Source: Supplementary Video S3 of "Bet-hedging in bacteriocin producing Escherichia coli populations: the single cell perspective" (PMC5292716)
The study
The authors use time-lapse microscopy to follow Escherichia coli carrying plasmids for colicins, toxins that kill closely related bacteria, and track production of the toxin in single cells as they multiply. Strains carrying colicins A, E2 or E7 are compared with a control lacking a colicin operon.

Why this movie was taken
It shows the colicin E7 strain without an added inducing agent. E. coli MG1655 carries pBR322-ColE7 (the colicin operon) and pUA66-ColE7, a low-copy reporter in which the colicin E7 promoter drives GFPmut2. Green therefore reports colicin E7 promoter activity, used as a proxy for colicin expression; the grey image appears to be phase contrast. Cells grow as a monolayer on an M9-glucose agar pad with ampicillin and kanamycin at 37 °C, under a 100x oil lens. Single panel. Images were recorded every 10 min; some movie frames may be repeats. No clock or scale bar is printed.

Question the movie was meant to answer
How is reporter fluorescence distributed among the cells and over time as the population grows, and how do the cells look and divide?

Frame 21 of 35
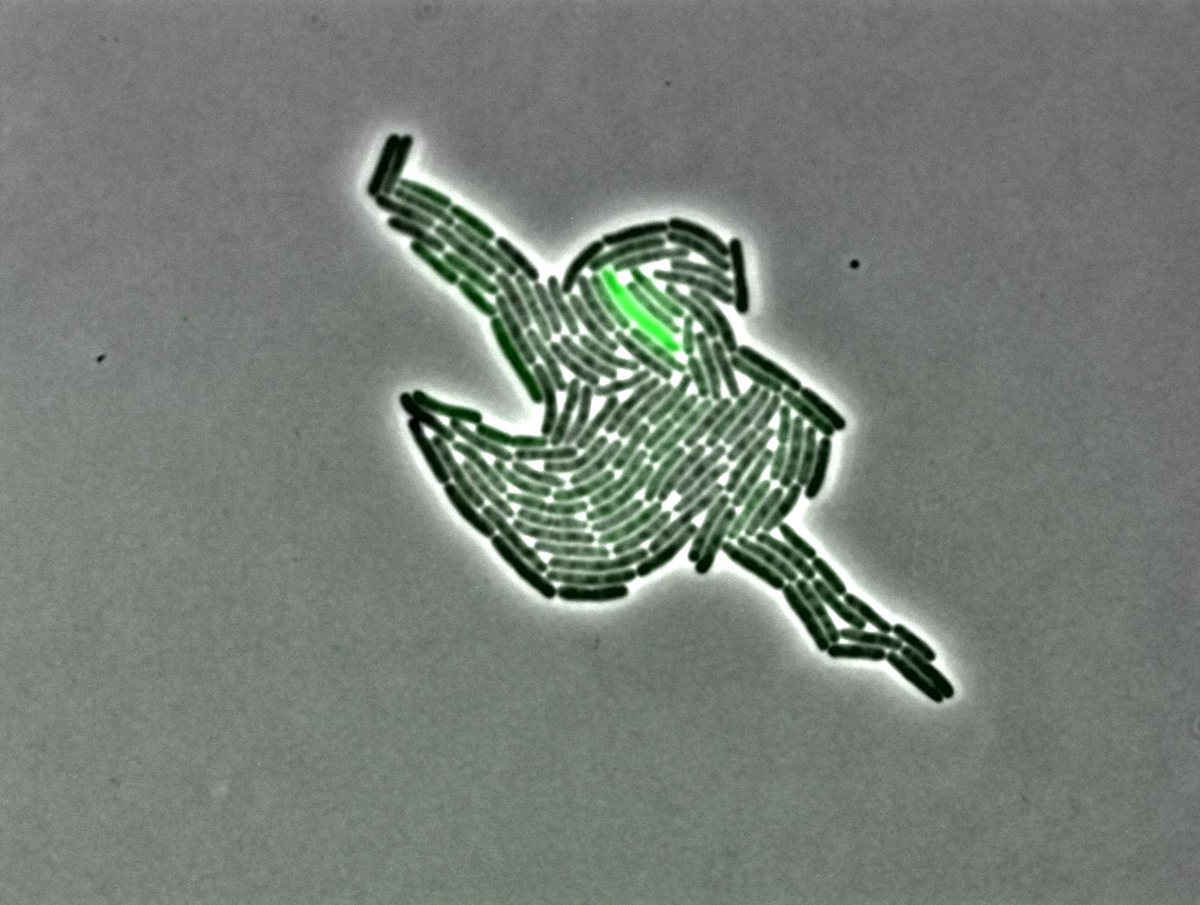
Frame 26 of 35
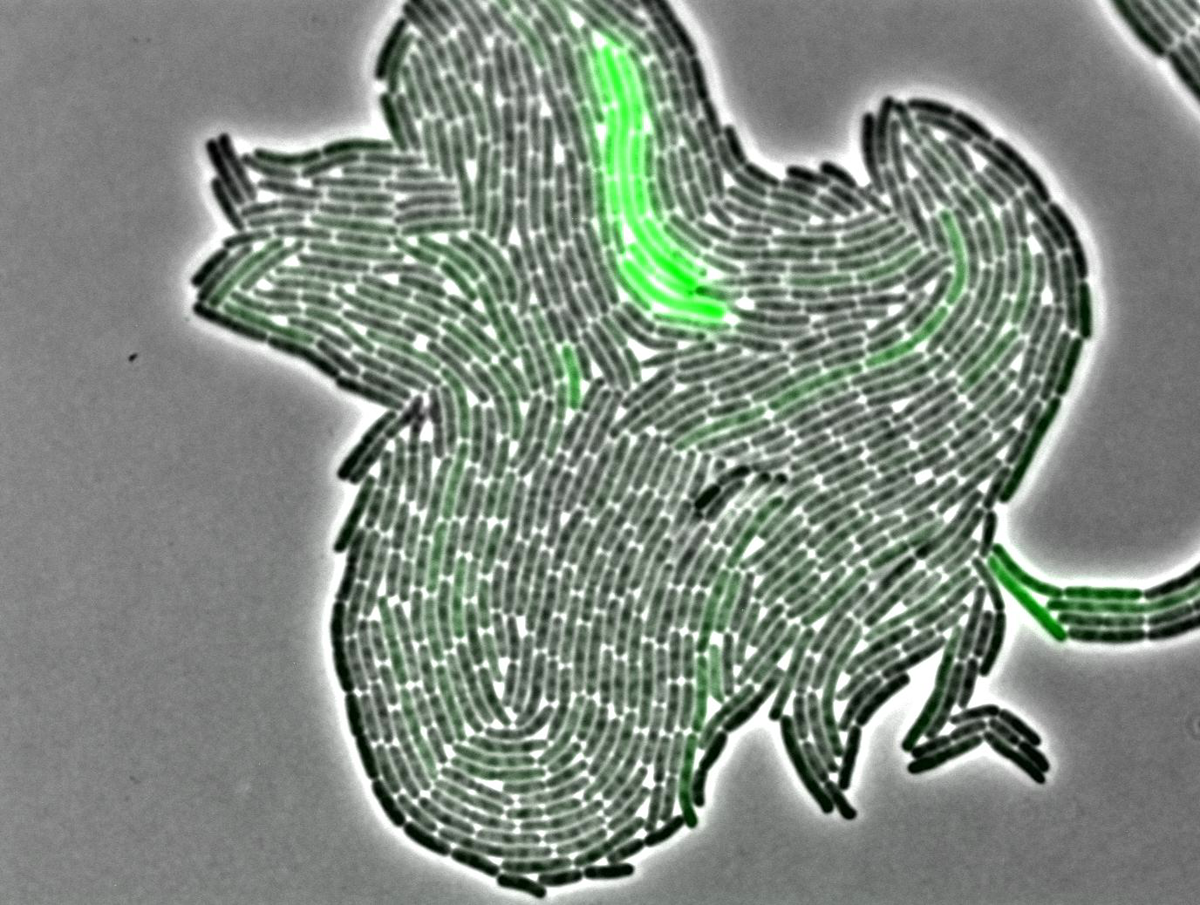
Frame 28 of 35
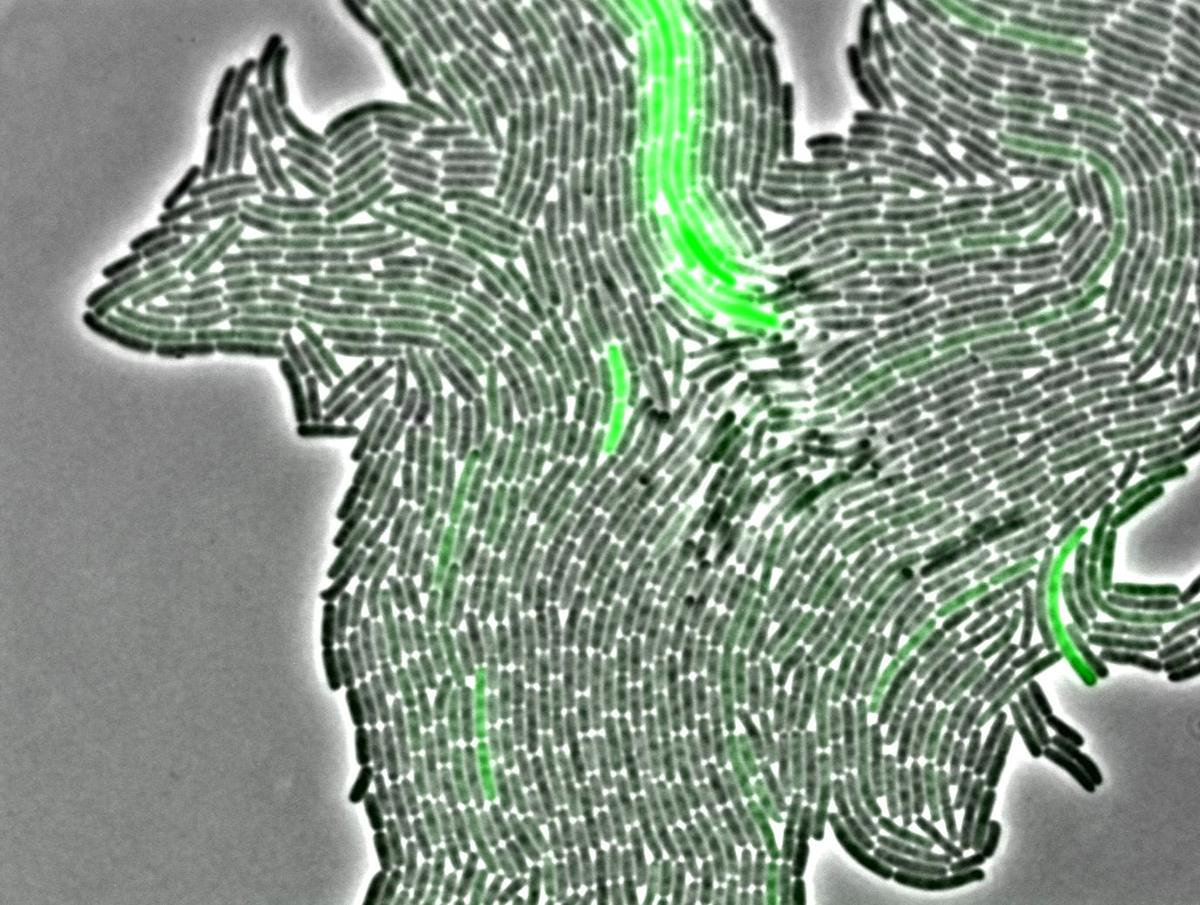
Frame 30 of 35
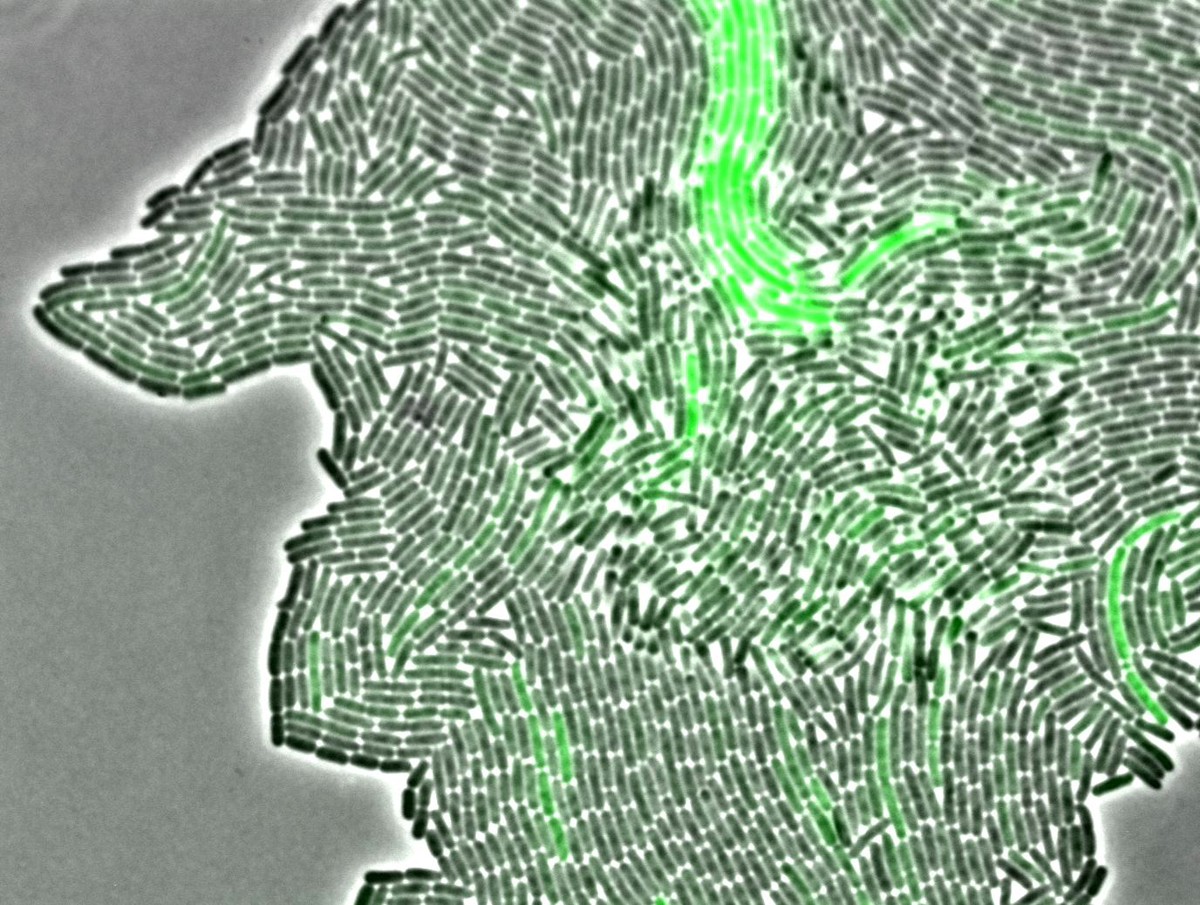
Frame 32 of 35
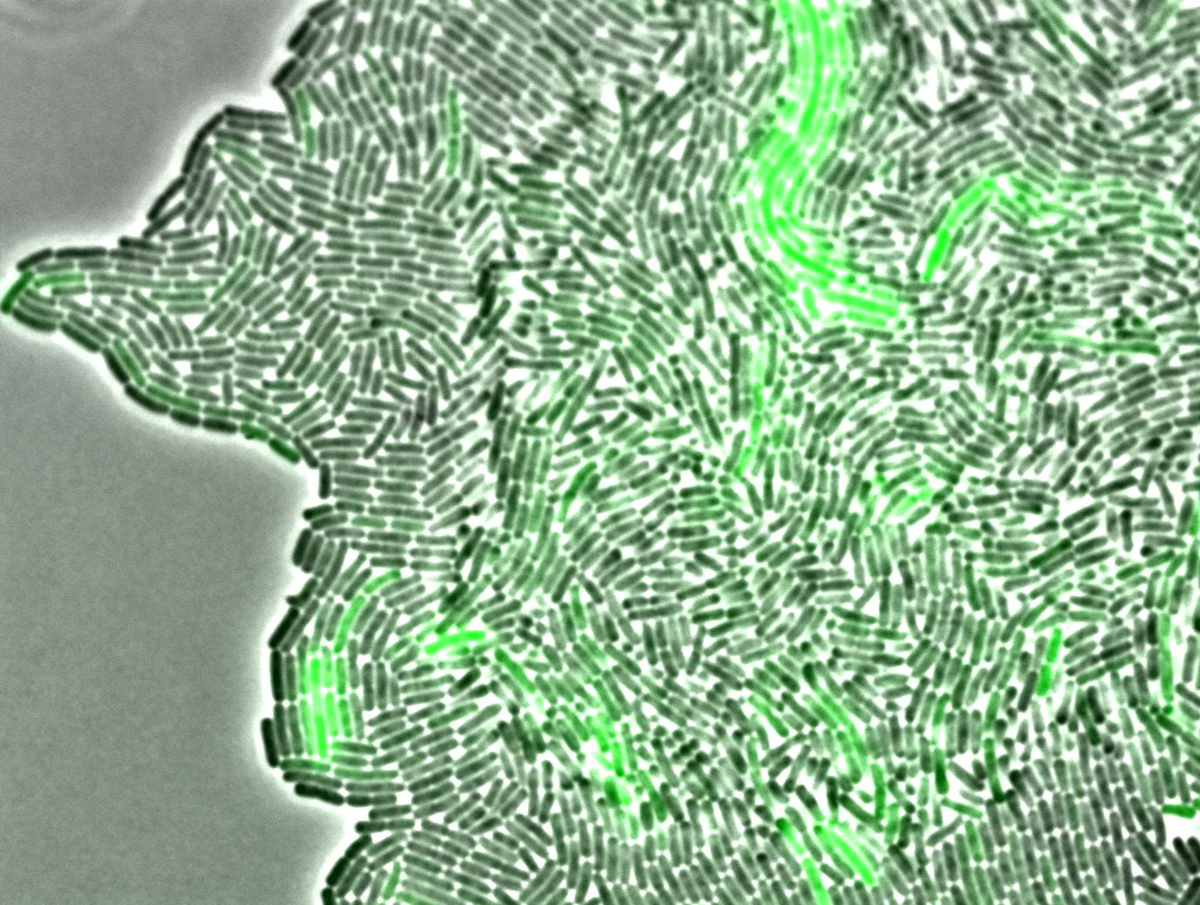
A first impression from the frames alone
Strong colicin E7 producers keep growing and dividing for over ten frames instead of lysing. Frames: the cell rises above its neighbours at frames 19-20, is intense by frame 21, and becomes a multi-file band that lengthens, delays division, shows septal gaps by frames 27-28 and remains intact to about frame 31-32. No ghosts or gaps are visible. Established: the colicin E7 operon includes a lysis gene and strong SOS induction usually commits producers to die. Inference: promoter firing is uncoupled from lysis here, perhaps by post-transcriptional control of the lysis gene, by a submaximal SOS response, or because the reporter fires without the operon firing. Growth should dilute stable GFP, so persistent brightness suggests continuing promoter activity, although display saturation may hide dilution.

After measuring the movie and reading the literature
Two bright toxin-reporter cells elongate without bursting
In this toxin-carrying E. coli colony, the two brightest cells that could be traced both stayed intact for at least six more frames (2 of 2): one stopped growing and the other became a very long filament that probably divided once, and one similar bright long cell appears in the control without toxin genes.

A colicin operon carries a lysis gene, so a cell that switches it on strongly is expected to die. The first reader saw the brightest lineage in this colicin E7 colony growing and dividing for over ten frames. Its intactness holds for the two cells I could trace; normal division does not. Viability and cause are untested: there is no dye, SOS marker or raw fluorescence.

Two cells light up independently, P1 at frame 20 and P2 at frames 21-22. P1 reaches about 120 px and shows no net elongation afterwards. P2 goes from 119 px at frame 23 to 269 px at frame 26, near the colony's growth rate. It has fewer septum-like peaks than its neighbours (1 against 4 and 4 at frame 26), but one mid-length peak deepens through frames 24-27, so it probably divided once. The same septum test does not separate P1 from its neighbours. Blur explains much of the multi-file appearance: in unclipped frame 20 the glow is half its peak one cell width away. Both cells are intact at frame 28; later the colony piles up and fates are lost.

Cell brightness is clipped, so I used the glow beside the cells. P1 rises and then shows a noisy plateau. P2's glow rises while it lengthens, which suggests synthesis, but rising haze and unknown display gain weaken this.

The informative comparison is the control without a colicin operon. One bright cell there lengthens from about 51 to 138 px with no visible division or lysis. One cell is enough to show that the appearance can occur without colicin, not how often. I infer sporadic SOS induction, although P1's arrest is not what simple filamentation predicts. Delayed lysis-gene translation may contribute in the E7 strain; nothing here tests it.

The paper already says expressers are elongated and seldom lyse in glucose medium. It makes an exception for E7, 'lysed at 22nd time point', citing Fig. S4, where one cell brightens at 200-220 min and its marker is then missing. Fig. 1C matches frame 24 of this movie and two timings agree, so the tree may trace this movie and the missing marker may be a lost track. I could not match the whole tree. Figs 2, 3 and S5 were read only as text and legends.

Single-cell work on colicin E2 already treats toxin expression and release as separately timed. This is a new case of a known kind; what remains is a possible disagreement, based on three cells, between the movies and two statements in their paper.

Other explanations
Rivals can act together.
1. Post-transcriptional delay of the lysis gene (CsrA), about 40% as a contributor: reported for E2, untested here; can explain intact E7 cells, not the look of the control cell, which has no lysis gene.
2. Reporter plasmid fires while the operon is silent or lysis protein too low, about 30% as a contributor: separate plasmids; not testable here.
3. Pure inheritance of stable GFP in P2, about 25%: glow rises while length grows, but haze, band width and display gain weaken that evidence. For P1 after frame 22 no further synthesis is required.
4. Late lysis hidden by overgrowth after frame 28, about 30%: fates are lost there. Lysis before frame 28: about 5%.
5. P1 is intact but dead or permanently arrested, about 25%: no net elongation after frame 21; no dye.
6. Display artefact: does not create the bright cells, but clipping and blur contribute to the multi-file band.

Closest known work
Nearest opened: the source, PMC5292716 (text read apart from the last legends and references). Same movie; already reports elongated, seldom-lysing expressers. What is left as new: two traced E7 cells intact past the stated lysis time point, and one bright elongated control cell.
PMC5916893 (opened, one passage returned): colicin E2; control of the delay between toxin-gene and lysis-gene expression. Same theme of firing separated from release; E2, not E7.
PMC4353708 (opened, one introductory passage; abstract opening): E2 single-cell time-lapse, heterogeneous SOS-driven expression. Too little was read of either to exclude a report of long-lived filamentous producers there.
PMC5157957, PMC2994835, PMC7372221: abstract openings only. Two searches were made, so absence in the literature is not established.

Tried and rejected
Summed green above threshold: rejected for clipping and glow. First path tracing: septum counts unreliable because of forced waypoints and file-hopping at frames 27-28; replaced by straightened strips, which still do not discriminate for P1. 'P2 never divides': dropped, because a deepening mid-length peak suggests one division. 'Four of four movies repeat': narrowed to one traced control cell plus overviews. Automatic cell counts oversegment; only colony area used. Lineage match to Fig. S4 failed.

